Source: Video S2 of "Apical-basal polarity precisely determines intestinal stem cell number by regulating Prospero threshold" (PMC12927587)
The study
The authors ask how the number of intestinal stem cells is set during pupal development, using lineage tracing and live imaging of dissected pupal midguts to follow polarity proteins and the cell-fate factor Prospero (Pros).

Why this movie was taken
It is part of the basic description of the normal lineage, without gene knockdown, at about 52 h after pupal formation. It follows an enteroendocrine mother cell (EMC), the Pros-positive daughter of a pupal stem cell, around its division. Red is membrane tdTomato driven by esg-Gal4 in the stem cell lineage; green is Pros tagged with GFP at its own gene. Left panel: both colours; right panel: green only. The gut is cultured ex vivo in gelatin medium at about 25°C and imaged by confocal z-stacks (2 µm steps). The methods give one stack per 60 s; the printed clock runs from 0 to about 1 h 36 min. Scale bar 10 µm.

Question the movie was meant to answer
Where is Pros:GFP in the cell before, during and after division, and how is it shared between the daughters?

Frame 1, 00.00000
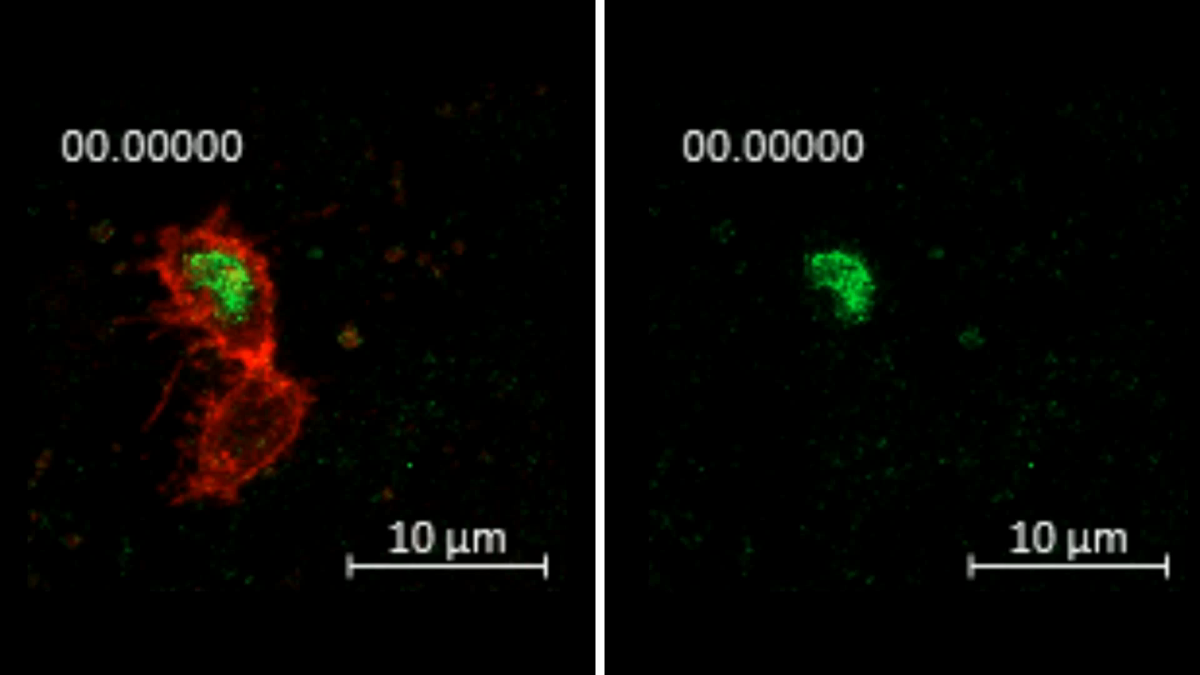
The pupal midgut is building its adult epithelium, and here we see two neighbouring cells of its stem cell lineage, both outlined by esg-driven membrane tdTomato. In this lineage, pupal stem cells divide to give a Pros-positive enteroendocrine mother cell (EMC), which is known to divide once more into a pair of hormone-secreting enteroendocrine cells. Pros is a homeodomain transcription factor that promotes enteroendocrine fate, and because GFP is fused to the endogenous protein, the signal reports where Pros itself sits.

The EMC appears to be in interphase: Pros:GFP fills a compact, curved domain about 4 µm long inside the cell, with little signal in the cytoplasm or at the cortex. That domain is most likely the nucleus, though no DNA marker confirms it. The EMC is irregular, with thin protrusions, and has not rounded for mitosis. The cell touching it has no Pros-filled domain, only a trace of GFP-channel signal a few percent as bright as the EMC's domain, which could be autofluorescence, bleed-through or very little Pros. At this stage new stem cells are reported to lie next to EMCs and to lack Pros (PMC10701448), so it is probably the stem cell sister, although their birth was not filmed.

Division will test how Pros is handled once the nuclear envelope opens. It could disperse and be shared equally, or bind one side of the cortex and go to one daughter, as it does in fly neuroblasts.

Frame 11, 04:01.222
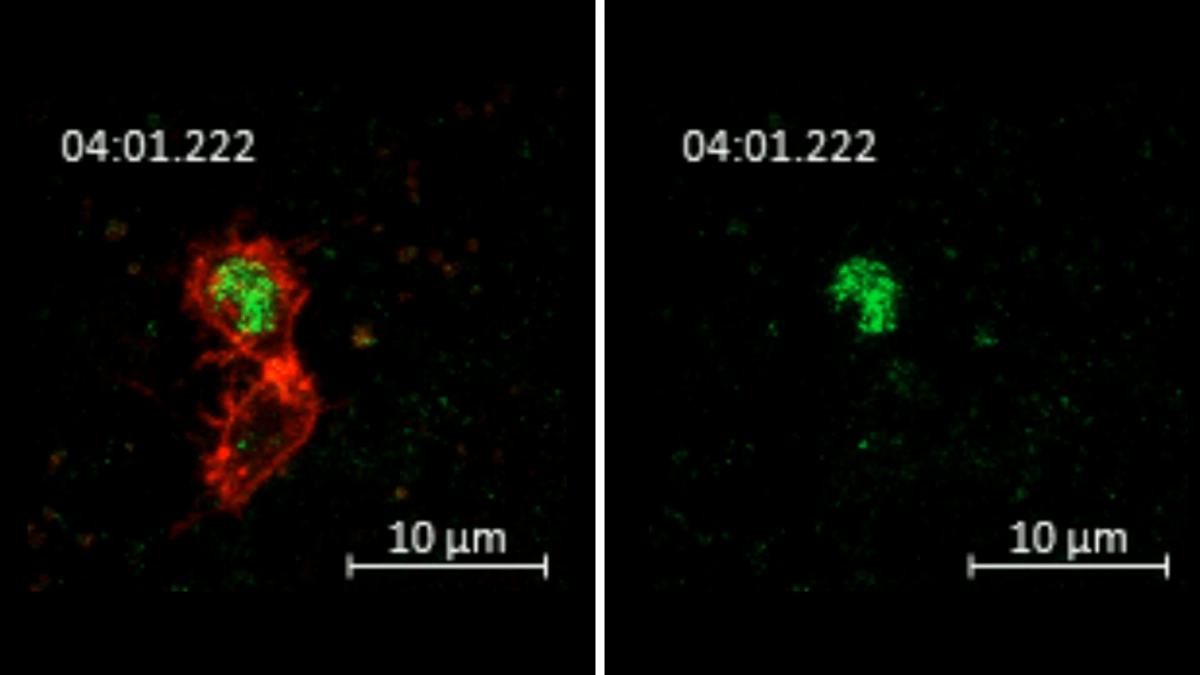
The EMC is drawing itself into a more compact shape while keeping Pros in what is probably an intact nucleus. Over four minutes its body changes from an elongated, ragged outline to a rounder one, and the long thin processes on its flank shorten or disappear, although short spikes remain. This could be the start of mitotic rounding, when cortical actomyosin tightens and adhesions loosen. Ordinary protrusive remodelling would look similar over so short a time, and both cells are reshaping their edges.

The Pros domain also covers about a third more area than at the start, at similar brightness, while the pair's membrane signal stays constant. The nucleus may be swelling, flattening or turning a broader side to view, or Pros may be accumulating, as EMCs are reported to do at this age (PMC10701448).

Pros:GFP argues against nuclear envelope breakdown so far: it stays confined and grainy, with no clear rise in the cytoplasm and no crescent at the cortex. The notch in the Pros domain persists as the cell changes shape, so it is probably a real feature, perhaps a nucleolus excluding Pros or internal membrane indenting the nucleus. The neighbour remains without clear nuclear Pros, and the two cells stay in contact through a membrane-rich junction.

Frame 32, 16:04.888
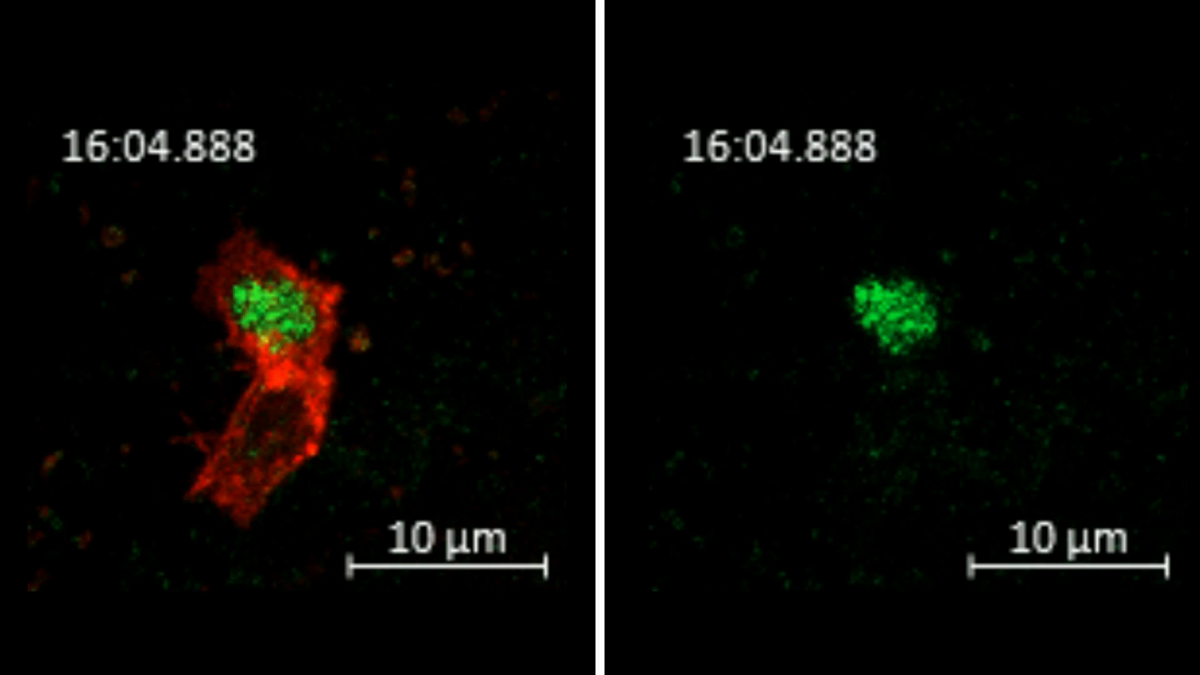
The EMC is still in interphase and keeps reshaping its edges, so the compaction at 4 min was probably ordinary edge remodelling rather than mitotic rounding. It first puts out thin, filopodium-like processes (clearest near 6 min). By 12 min a broader, diffuse membrane sheet covers the side away from its neighbour, and the outline is angular at 16 min. This is probably actin-driven spreading, although a tilt that brings the cell surface into view would look similar.

The Pros-filled nucleus is deformed or turned as the cell reshapes. Its long axis swings from roughly along the cell pair to more across it, it looks pinched into two lobes at 12 min, and it is compact again by 16 min. Its projected area meanwhile rises by another third, to about 11 µm², at nearly unchanged brightness. Swelling, flattening, turning or Pros accumulation could each do this. The notch is no longer obvious, which favours a changing nuclear fold over a fixed structure, unless it has rotated out of view.

The two lobes are not a division: Pros stays one confined mass, with no clear cytoplasmic rise or cortical crescent. The neighbour stays attached and still lacks nuclear Pros.

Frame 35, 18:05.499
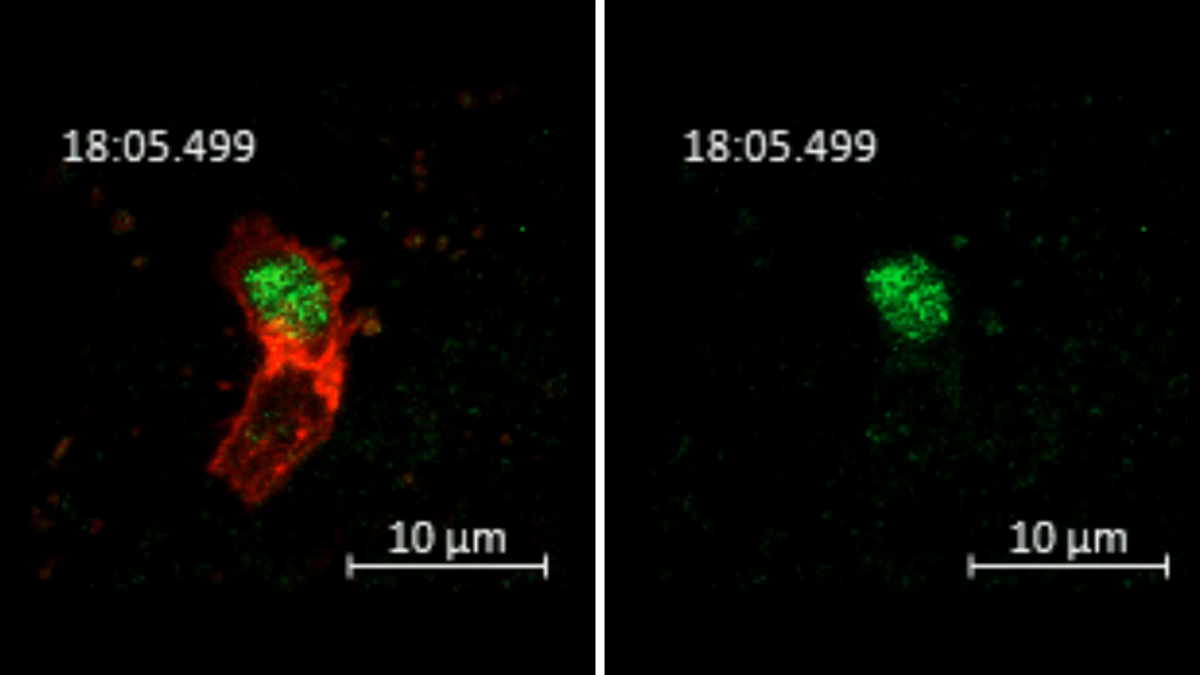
The EMC is still in interphase, or at most approaching mitosis, because Pros remains inside one bounded, probably nuclear domain. Over two minutes that domain becomes a fuller, smoother oval, and its coarse clumps look finer and more even. The gain in area is only a few percent, but it continues a rise that has nearly doubled the Pros domain since the start, with summed GFP up about 1.6-fold and the pair's membrane signal constant. The nucleus may be swelling, or relaxing and turning to show a broader profile, and the cell may also be accumulating Pros. Without a DNA or envelope marker these cannot be separated. Pros still shows no clear cytoplasmic rise or cortical crescent.

The edges of both cells keep remodelling, probably through actin turnover. The neighbour loses the thin processes on its flank, while the EMC bears short spikes along one side, so it has not rounded up. The broad sheet on its far side persists. The membrane-rich contact now resolves into a curved band with a small dark space beside it, showing that the cells remain joined while their contact changes shape. The neighbour still has no clear nuclear Pros. The pair's overall shift is mostly shared with surrounding particles, so it is sample drift rather than migration.

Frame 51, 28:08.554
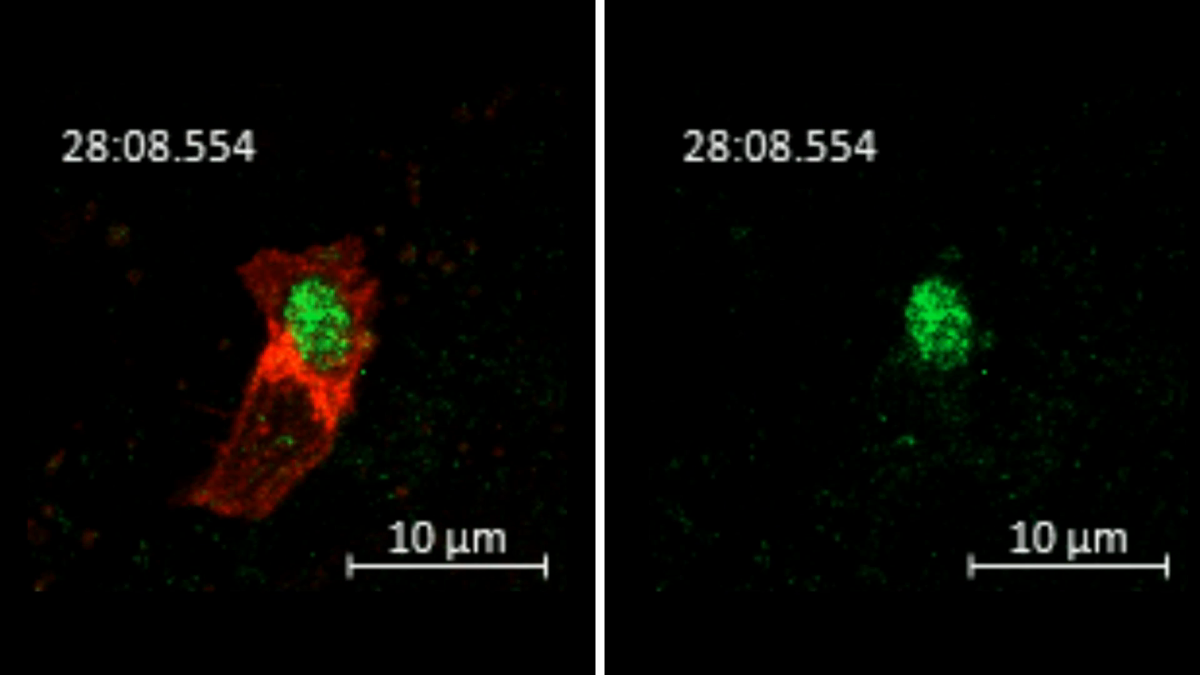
The EMC remains in interphase and keeps spreading, so mitotic entry is still not evident after 28 minutes. Its far side sends out a pointed process at about 24 min, and by 26 min the area around it has become a broad, ragged sheet, probably as actin-driven protrusions widen and merge. This is the opposite of mitotic rounding.

Pros stays in one bounded, grainy domain. Its growth ends at about 20 min, when it is a plump oval of about 4.7 by 3.7 µm. By 28 min it is slightly smaller and narrower, about 4.6 by 3.3 µm, lying roughly along the cell pair. Its summed signal holds steady, so little Pros is being lost. The nucleus is probably being squeezed or turned as the cell reshapes. Growth that stops without cell rounding gives little support to immediate pre-division swelling.

The neighbour also extends its far tip and puts out fine side processes, while staying joined to the EMC through the membrane-rich contact. Its membrane-poor interior, which probably includes its nucleus, still lacks a Pros-filled domain. The small GFP-channel specks there come and go, so they may be autofluorescent vesicles or noise rather than inherited Pros.

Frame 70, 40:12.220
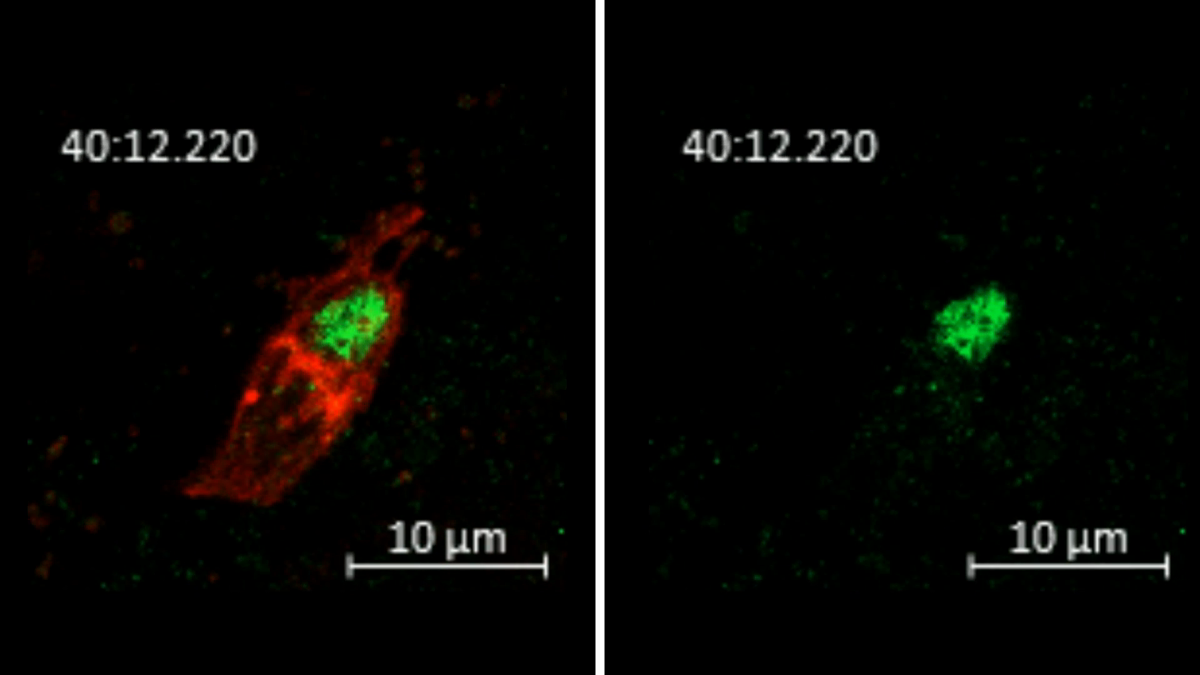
The EMC stops spreading and polarises, drawing its broad sheet into a narrow process that points away from its neighbour. The sheet thins from about 32 min and its tip splits by 36 min. At 40 min two slender branches flank an open gap, while the body fits more closely around the nucleus. Local membrane retraction could leave retraction fibres like these, as in early mitotic rounding, but the tip has also advanced about 2 µm, so actin-driven extension is more likely.

Pros stays in one bounded domain, nearly round from 32 to 38 min, then smaller and angular at 40 min. The nucleus is probably deforming or tilting again. Early chromatin reorganisation is possible, but Pros has not spread into the cytoplasm, so envelope breakdown is not evident.

Bright membrane spots, probably endocytic vesicles, appear inside the neighbour, most clearly at 36 min. It remains attached and without nuclear Pros.

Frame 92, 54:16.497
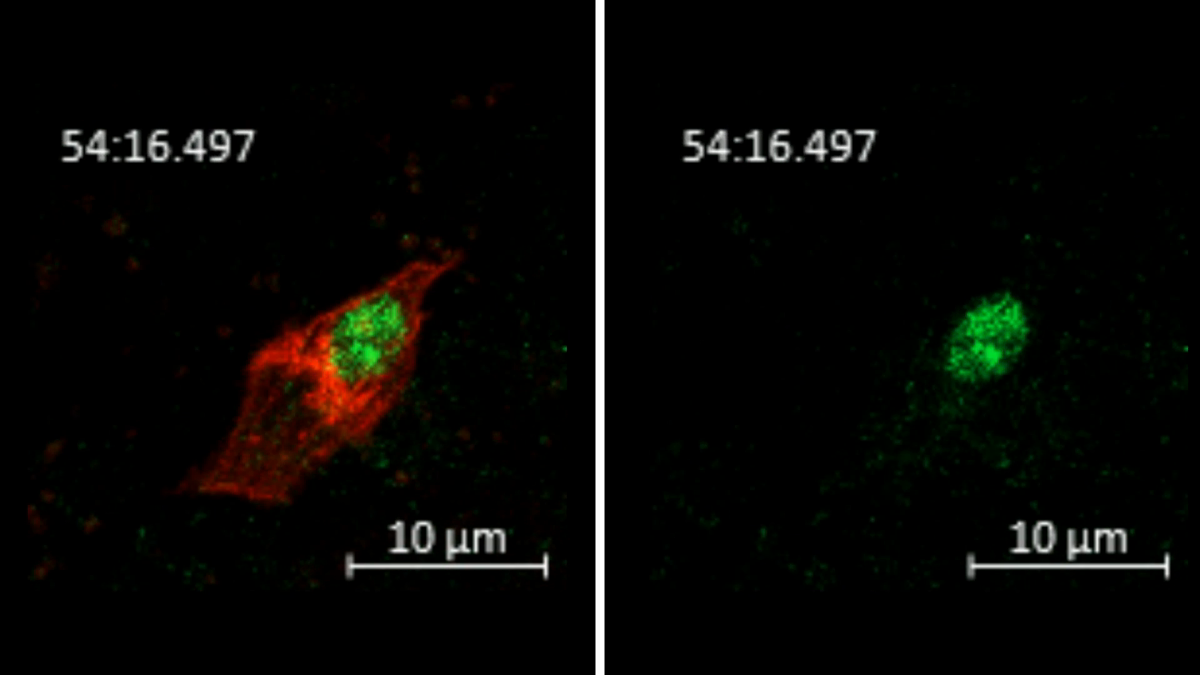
The EMC is still in interphase at 54 minutes and is replacing one protrusion with another. The forked process collapses into a thin stalk with a swollen tip by 46 min. A second process grows from the neighbouring corner of the cell from about 48 min, and from 52 min only this tapered one remains. The old tip may have been retracted or pinched off. This turnover suggests the earlier branches were short-lived probes or retraction remnants rather than a stable polarised extension.

Pros remains in one bounded oval, narrow at 46 to 50 min and broader and patchier at 54 min, with a dense clump toward the neighbour. Chromatin may be reorganising before mitosis, but nuclear tilt could look the same, and Pros shows no clear cytoplasmic rise or cortical crescent.

The membrane-rich contact spreads into a broad patch beside the nucleus by 54 min, probably because the interface tilts or folds, or membrane vesicles collect there. The neighbour stays attached without nuclear Pros. GFP-channel specks appear in it at 42, 44 and 50 min, change place and are gone by 54 min, so they are not a Pros-filled nucleus.

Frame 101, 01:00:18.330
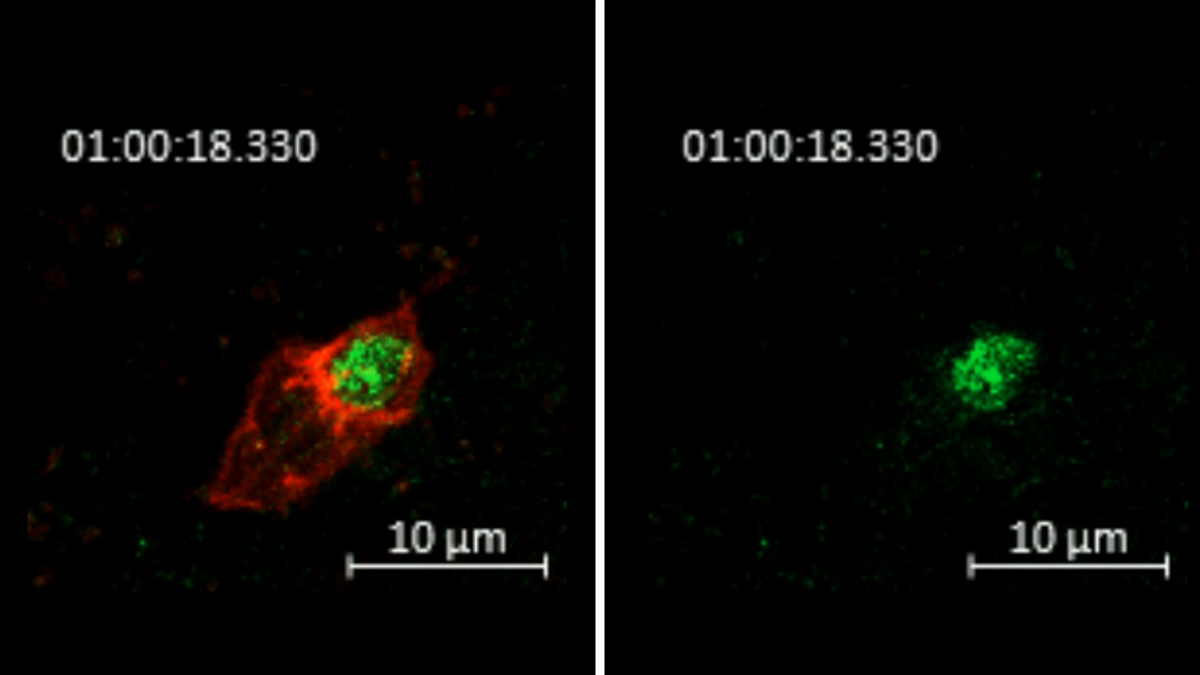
The EMC withdraws its remaining long process and draws its body in around the nucleus, making this the best candidate so far for the start of mitotic rounding. The tapered process is still extended at 56 min and thins to a thread by 58 min. By 60 min only a short point and a faint trail of membrane remain, so it probably retracted and left a fibre or fragments behind. The body is now compact but still angular. Earlier processes also collapsed and were replaced, so another round of protrusion turnover remains possible.

Pros gathers into coarse clumps at 56 min and is still a grainy, bounded oval at 60 min, with an edge as steep as before and nearly the same size. Just outside that edge, GFP rises slightly between 54 and 60 min but stays near a tenth of the level inside. This could be the first Pros leaving the nucleus, or out-of-focus light. The clumping may be chromatin reorganising before mitosis, but without a large cytoplasmic rise, envelope breakdown is not shown, and there is no cortical crescent.

The membrane-rich contact narrows from a broad patch into a band cupping the nucleus. The neighbour stays attached, with scattered membrane spots but no Pros-filled nucleus.

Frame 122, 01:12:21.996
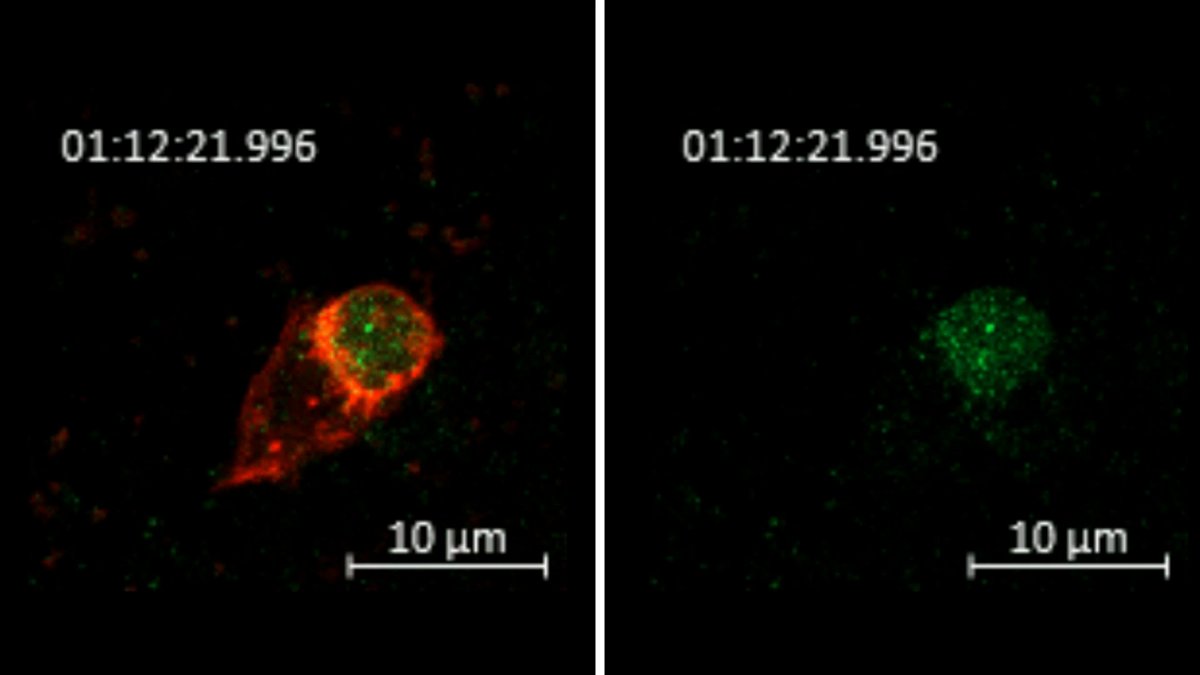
The EMC has entered mitosis, and Pros has dispersed from the nucleus through the whole cell. At 62 min the Pros domain loses its edge and dims while the cell rounds. By 64 min Pros fills a near-sphere about 5 µm across, almost out to the membrane. Nuclear envelope permeabilisation or breakdown, with Pros released from most chromatin, is the likely cause. Mean brightness halves as the occupied area grows by about half, while the summed signal falls only about 20%, so dilution explains most of the dimming. The retraction seen at 60 min therefore probably was early mitotic rounding, which usually gives the spindle room.

A small Pros-rich spot stays in the cell through 72 min. It is a clump at 62 to 64 min, a short bar at 66 min and a compact spot afterwards, roughly three to four times brighter than the diffuse pool, and it changes position. Some Pros may linger on chromatin or in condensates, but nothing here identifies the structure.

Pros forms no sustained cortical crescent, unlike in neuroblasts, so unequal inheritance looks less likely. No furrow has formed by 72 min. The neighbour narrows but stays attached, its membrane-rich contact cupping the EMC, and remains without nuclear Pros.

